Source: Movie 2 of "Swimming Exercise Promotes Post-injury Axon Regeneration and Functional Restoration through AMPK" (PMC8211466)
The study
The authors cut the axon of one PLM touch neuron with a laser in living worms, place the worms in M9 buffer for a swim session (usually 90 min), and test how this affects axon regrowth and the response to gentle touch.

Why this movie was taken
It belongs to a control experiment asking whether the movement itself, rather than being in liquid, matters. Left panel, labelled "Untreated": a worm without drug. Right panel, labelled "Levamisole treated": a worm given 5 mM levamisole, a drug that acts on muscle, for 15 s before being moved to the swimming well. Transmitted-light stereo microscope view; worms appear dark on grey and no fluorescent marker is shown. The experiment used day-3 adults carrying a touch-neuron GFP reporter, but the genotype and age of these two worms are not stated. Filmed at 15 frames/s and said to be shown at 50 frames/s; the printed clock runs from 0.0 to 4.9 s. No scale given.

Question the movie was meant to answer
How do body posture and movement in liquid compare between the untreated and the levamisole-treated worm?

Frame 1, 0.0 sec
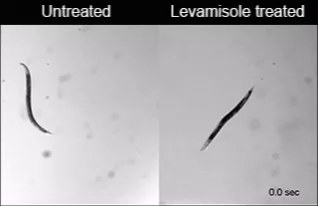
Each worm is a fluid-filled tube bent by body-wall muscle running lengthwise in dorsal and ventral bands. Normally, cholinergic motor neurons excite muscle on one side while GABA neurons relax the other, and alternating these states along the body produces swimming, known from other work to run at roughly two cycles per second in liquid. PLM, a touch neuron with its cell body in the tail, sends its axon forward along the flank, so bending probably strains it repeatedly. Levamisole activates a class of acetylcholine receptors on these muscles, holding them depolarized so that both sides contract together. The comparison therefore asks whether the drug removes the movement while leaving the worm in the same liquid.

The untreated worm has uneven muscle activity along its length: its anterior and posterior curve in opposite directions, a shallow S that fits a passing phase of a swimming stroke. The paler end, hooked over, is probably the head, ahead of the dark, granule-filled intestine. The treated worm lies almost straight with only slight kinks, as expected if opposing muscles pull about equally, although a relaxed worm or one caught mid-stroke could look similar. A single frame cannot show movement, so paralysis is still untested.

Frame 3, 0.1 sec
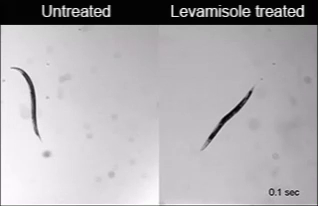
The untreated worm is passing a bend from its anterior toward its tail. The hook near the presumed head has deepened and spread into the anterior body, while the opposite posterior bend has largely straightened and the tail has swung inward. Muscle on the concave side of the anterior is probably shortening while the side that held the posterior bend relaxes. In other work, stretch-sensitive coupling among motor neurons helps pass bends backward. This direction fits forward swimming and supports the head assignment, though one step cannot exclude a backward-swimming worm with its ends reversed. The posterior, where PLM lies, changed curvature within about 0.1 s, so the flank was flexed quickly.

The levamisole-treated worm kept the same nearly straight posture and slight kinks, in the same place. Being caught mid-stroke is now less likely, which fits sustained contraction of opposing muscles, but a brief pause remains possible over so short an interval.

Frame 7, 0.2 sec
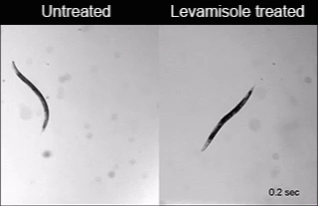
The untreated worm has carried one bend through its body and started the opposite one. The anterior bend first spread until most of the body formed a C, then settled in the posterior half while the presumed head swung back and curved the other way. The S is now reversed from the opening frame, so about half a stroke took a little under 0.2 s on the printed clock. That is faster than the 1.5 cycles per second measured for worms swimming in open liquid [PMC2430527], so the clock may not be running in real time. Probably the anterior muscle that had been shortening is now inhibited while its opposite side is excited, with the earlier activity still running toward the tail. The posterior flank has gone from one curvature to the other, so tissue around PLM was probably stretched on one side and compressed on the other.

The levamisole-treated worm made no comparable bend while its neighbour completed this half-stroke, and its slight kinks stayed put. A pause between strokes is less likely, and sustained contraction fits better, though posture alone cannot distinguish it from inactive muscle.

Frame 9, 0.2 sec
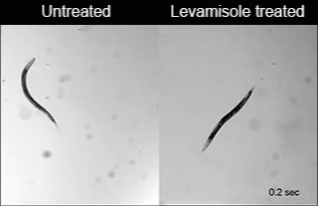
The untreated worm is driving its second, opposite bend backward. The curve that had just begun at the head has deepened and now spans the anterior half, while the earlier bend survives only as a slight counter-curve near the tail. Muscle on the newly concave side is probably being recruited successively from head to midbody, with the opposite side inhibited as the wave arrives. The backward-moving bend and the body's shape now agree: the blunter, pale end fits the head and pharynx, and the finely tapered end the tail, making backward swimming with reversed ends unlikely.

Most of this happened within one printed clock step, under 0.1 s, so the posterior flank again changed curvature quickly. Worms normally bend dorsoventrally and PLM runs along the lateral side, so its strain is probably smaller than at the body's dorsal and ventral edges.

The levamisole-treated worm did not visibly change, consistent with muscle that is no longer alternating.

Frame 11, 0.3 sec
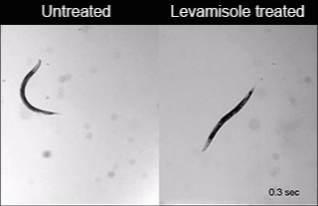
The untreated worm is finishing one bend at the rear while its head begins the next. The curve that spanned the anterior half has moved back into the midbody and posterior, the tail's counter-curve is gone and the tail has swung round, so most of the body forms one deep C. At the same time the nose has started to turn the opposite way. Head muscles have probably already switched sides while muscle farther back is still being recruited on the concave side. This overlap fits a wave longer than the body, as known from other work for swimming in thin liquid [PMC4277086], where crawling would show a tighter S.

The posterior flank, where PLM runs, has now passed from slight curvature one way to clear curvature the other within about 0.1 s.

The levamisole-treated worm looks almost unchanged, but its anterior has drifted about 10° toward one side relative to the midbody since the start, while the posterior held its angle. Tension between opposing anterior muscles is perhaps becoming slightly unequal. Over the same time its neighbour nearly completed a whole cycle, so this is far too slow and small to be a stroke.

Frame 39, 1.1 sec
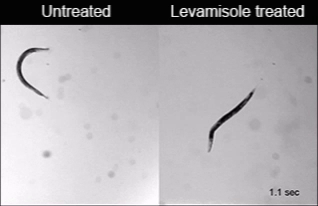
The levamisole-treated worm is not completely paralysed. Its anterior has slowly bent by about 45° relative to the midbody, forming a sharp kink about a quarter of the way back, in the front of the dark intestine, while the midbody and tapered end stayed almost still. The bend built up over about 0.7 s on the clock and held without reversing, so tension probably became unequal between opposing anterior muscles. A 15 s exposure may simply be too short for full paralysis: in another study, worms kept in 5 mM levamisole took nearly 6 min to stop moving [PMC7339059]. Levamisole-insensitive receptors could also still drive this muscle. Passive bending by fluid is less likely, since the rest of the body barely moved. No wave travelled toward the tail.

The untreated worm kept alternating muscle sides, passing through nearly three full cycles between opposite deep C bends, and moved headward by about a quarter of its length, confirming forward swimming. A full cycle takes about 0.3 s on the printed clock, faster than the usual one and a half to two per second; the clock may reflect accelerated playback, which leaves the contrast between worms intact.

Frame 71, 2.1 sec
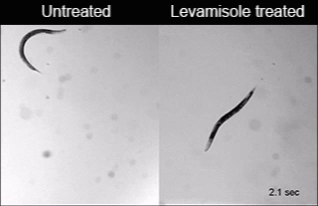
The levamisole-treated worm still has slow, weak control of its anterior, without producing a swimming stroke. Its sharp kink relaxed until the body was almost straight, and a shallower, broader bend toward the same side then formed slightly farther back, about a third of the way along, so the imbalance I described as held was only temporary. Contraction on the two sides of the anterior probably drifts out of balance and partly recovers, either through residual motor drive or uneven drug action. The bend never reached the tail, and the posterior, where PLM lies, hardly flexed. Because the muscle can still change tension, this is strong suppression rather than complete paralysis.

The untreated worm kept swinging between opposite bends about every 0.3 s on the clock, with no sign of fatigue or pausing. Its tail end swept from one curvature to the other in each cycle, so the tissue around PLM keeps being flexed. Net progress headward was about 0.3 of a body length over roughly three strokes, a tenth per stroke, so much of each stroke probably slips in thin liquid. Its path has begun to veer toward the side of its deeper midbody bends, so drive to dorsal and ventral muscle is probably slightly unequal, which steers the worm without interrupting the rhythm.

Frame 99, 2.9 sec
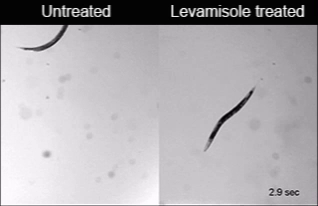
The levamisole-treated worm can still bend strongly at one place, but it does not pass that bend along or follow it with an opposite one. The shallow bend a third of the way back, ahead of its midbody, sharpened to roughly 60° by about 2.5 s, then eased back to almost the posture it started from, while the posterior third hardly flexed. My earlier word "weak" undersold this contraction. Muscle on one side there probably gained and lost tension against the other, through residual motor drive or uneven drug action. In other work, levamisole left worms hypercontracted near the head and more relaxed farther back [PMC7339059], which would fit activity confined to the anterior. Even this incomplete paralysis spares the region around PLM from rhythmic bending.

The untreated worm kept swimming headfirst, turning toward the side of its deeper bends, and its anterior is now partly out of view. Its tail half still swung from one curvature to the other and back about every 0.3 s on the clock, so the rhythm shows no sign of slowing. In the treated worm, the easing of a single bend took about as long as that whole cycle.

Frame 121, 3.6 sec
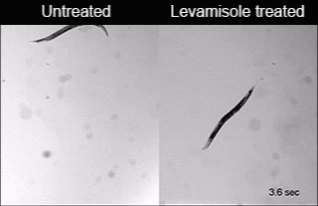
The levamisole-treated worm still makes local adjustments of muscle tension, now at its nose, but they do not become a stroke. The bend ahead of its midbody continued to ease to about 15°, while the pale tip turned slightly to the opposite side and stayed there for most of one stroke of its neighbour. Muscle on one side of the head probably gained slightly more tension, through residual head motor drive or uneven relaxation. The posterior third, where PLM lies, held its shape, and the worm made no net progress.

The untreated worm, though partly out of view, completed about two full cycles, each still taking about 0.3 s on the clock, and its tail reversed curvature whenever it could be seen. It advanced headward by roughly a seventh of its length per cycle and has now turned well away from its original heading. Its motor circuit therefore shows no sign of slowing, so the contrast remains repeated posterior flexing against a nearly still posterior.

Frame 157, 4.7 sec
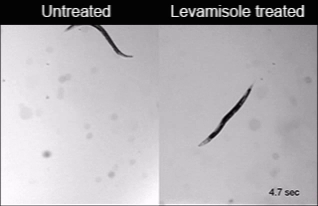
The levamisole-treated worm can still enlarge a bend in its anterior, but cannot turn it into a swimming wave. The slight nose turn has become a bend involving about the anterior third, ending just ahead of the midbody, and it grew slowly in one place while the untreated worm made more than three strokes. Either the tension imbalance spread a short way backward, or muscle behind the head tightened separately. Residual motor drive probably acts against broadly sustained contraction, with too little relaxation on the opposing side to carry the bend further. The posterior, around PLM, barely flexed and the worm gained no ground.

The untreated worm still passes bends from head to tail, each followed by its opposite, in about 0.3 s on the clock. It has advanced headward by between a third and a half of its length since the last note. Its rhythm looks undiminished, and its bends are still deep wherever the body is in view, so both worms share the liquid environment but only the untreated worm's tail is flexed rhythmically. The movie does not show what that does to PLM.

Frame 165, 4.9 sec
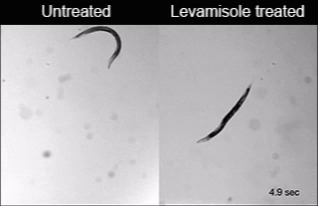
The untreated worm is still producing new bends at its head and passing them toward its tail. At the start a small curve at its pale, blunt head opposed the existing bend; that curve spread backward, then the head hooked the other way and this new bend deepened until most of the body formed a C. The nose now starts to counter-curve, so nearly another full cycle has passed in about 0.2 to 0.3 s on the clock. Anterior muscle probably switches sides before the previous wave has left the posterior. The tail was briefly out of view, but the visible posterior reversed curvature, so the region around PLM was flexed again.

The levamisole-treated worm turned its head slightly farther from the trunk while its posterior barely moved, and no wave followed. Residual anterior control therefore persists without coordinated alternation. To the end, both worms share the liquid, but the drug largely removes rhythmic posterior bending; effects on PLM regrowth remain unseen here.

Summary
Swimming depends on dorsal and ventral body-wall muscle contracting in alternation, with each bend passed from head to tail. The untreated worm did this throughout. Between 0.0 and 0.2 s its S shape reversed, and deep C bends then alternated about every 0.3 s on the clock until 4.9 s, roughly sixteen cycles. The wave was nearly two body lengths long and carried the worm headfirst by about a tenth of its length per stroke, roughly one and a half body lengths along a path that turned toward the side of its deeper bends. Each fully visible cycle reversed the posterior curvature, so tissue around PLM was repeatedly flexed.

Levamisole activates acetylcholine receptors on muscle and probably kept opposing sides active together. The treated worm stayed mostly straight and in place, but was not fully paralysed. It kinked by about 45° a quarter of the way back by about 1.0 s, relaxed, and bent again to about 60° a third of the way back at 2.5 s, easing by 2.9 s. It then turned its nose the other way by 3.6 s and enlarged that bend by 4.9 s. None of these bends travelled to the tail. Muscle tension could therefore still change locally, but without the coordinated alternation that makes a stroke.

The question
The movie answers the question clearly for these two worms. The untreated worm alternated deep, full-body bends and advanced (0.0, 0.2, 1.1 and 4.9 s), although part of its body was out of view for much of the second half. The treated worm made only slow, local anterior bends (1.1, 2.5, 3.6 and 4.9 s). The kymograph, taken across its body, shows slow deflections near 1.0 and 2.6 s and no rapid rhythm. Posterior curvature varied over only about 10° in the treated worm, against about 30 to 60° in the untreated one. Levamisole thus greatly reduced movement in liquid without abolishing it. One worm per condition over a few seconds cannot show how consistent this is, whether it lasts 90 min, or how it affects PLM.

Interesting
First, the treated worm's anterior bent to opposite sides at 1.1 and 4.9 s, while its posterior barely flexed. In other work, levamisole leaves worms hypercontracted near the head and more relaxed behind, and worms kept in 5 mM take nearly 6 min to stop moving [PMC7339059]. A 15 s exposure may therefore leave paralysis incomplete, with uneven contraction or residual drive in the anterior. The regional difference is clear; its cause is not. Calcium imaging of head and tail muscle, with graded exposures and receptor mutants, could separate these.

Second, the treated worm showed no obvious shortening: the two worms are within about 4% of each other in length if both panels share a scale. Wild-type worms do shorten when first placed on levamisole, then partly relax [PMC10486475]. Sustained contraction, which I inferred earlier, may be partial. Confidence is low without a pre-drug image; measuring the same worm before and after treatment would test this.

Third, the 0.3 s cycle may be a clock effect. Every image appears twice in the file, so a cycle spans only about five distinct images. If these are consecutive at 15 frames/s, the worm makes about three strokes per second, faster than the 1.5 per second measured in open liquid [PMC2430527]. The clock advances 0.06 s per distinct image, exactly three frames of a 50 frames/s playback; if two of every three recorded images were dropped, the real cycle is about 1 s. Original timestamps would settle it. The contrast between worms holds if both panels share the same timing.

Fourth, PLM lies on the flank, and lateral touch axons sit close to the neutral axis of dorsoventral bending, where strain is modest [PMC5298879]. If movement helps PLM, stretch of the axon is only one possible route; muscle activity or signals from the moving body are others. This is untested here; displacing the axon from the flank during swimming would separate them.

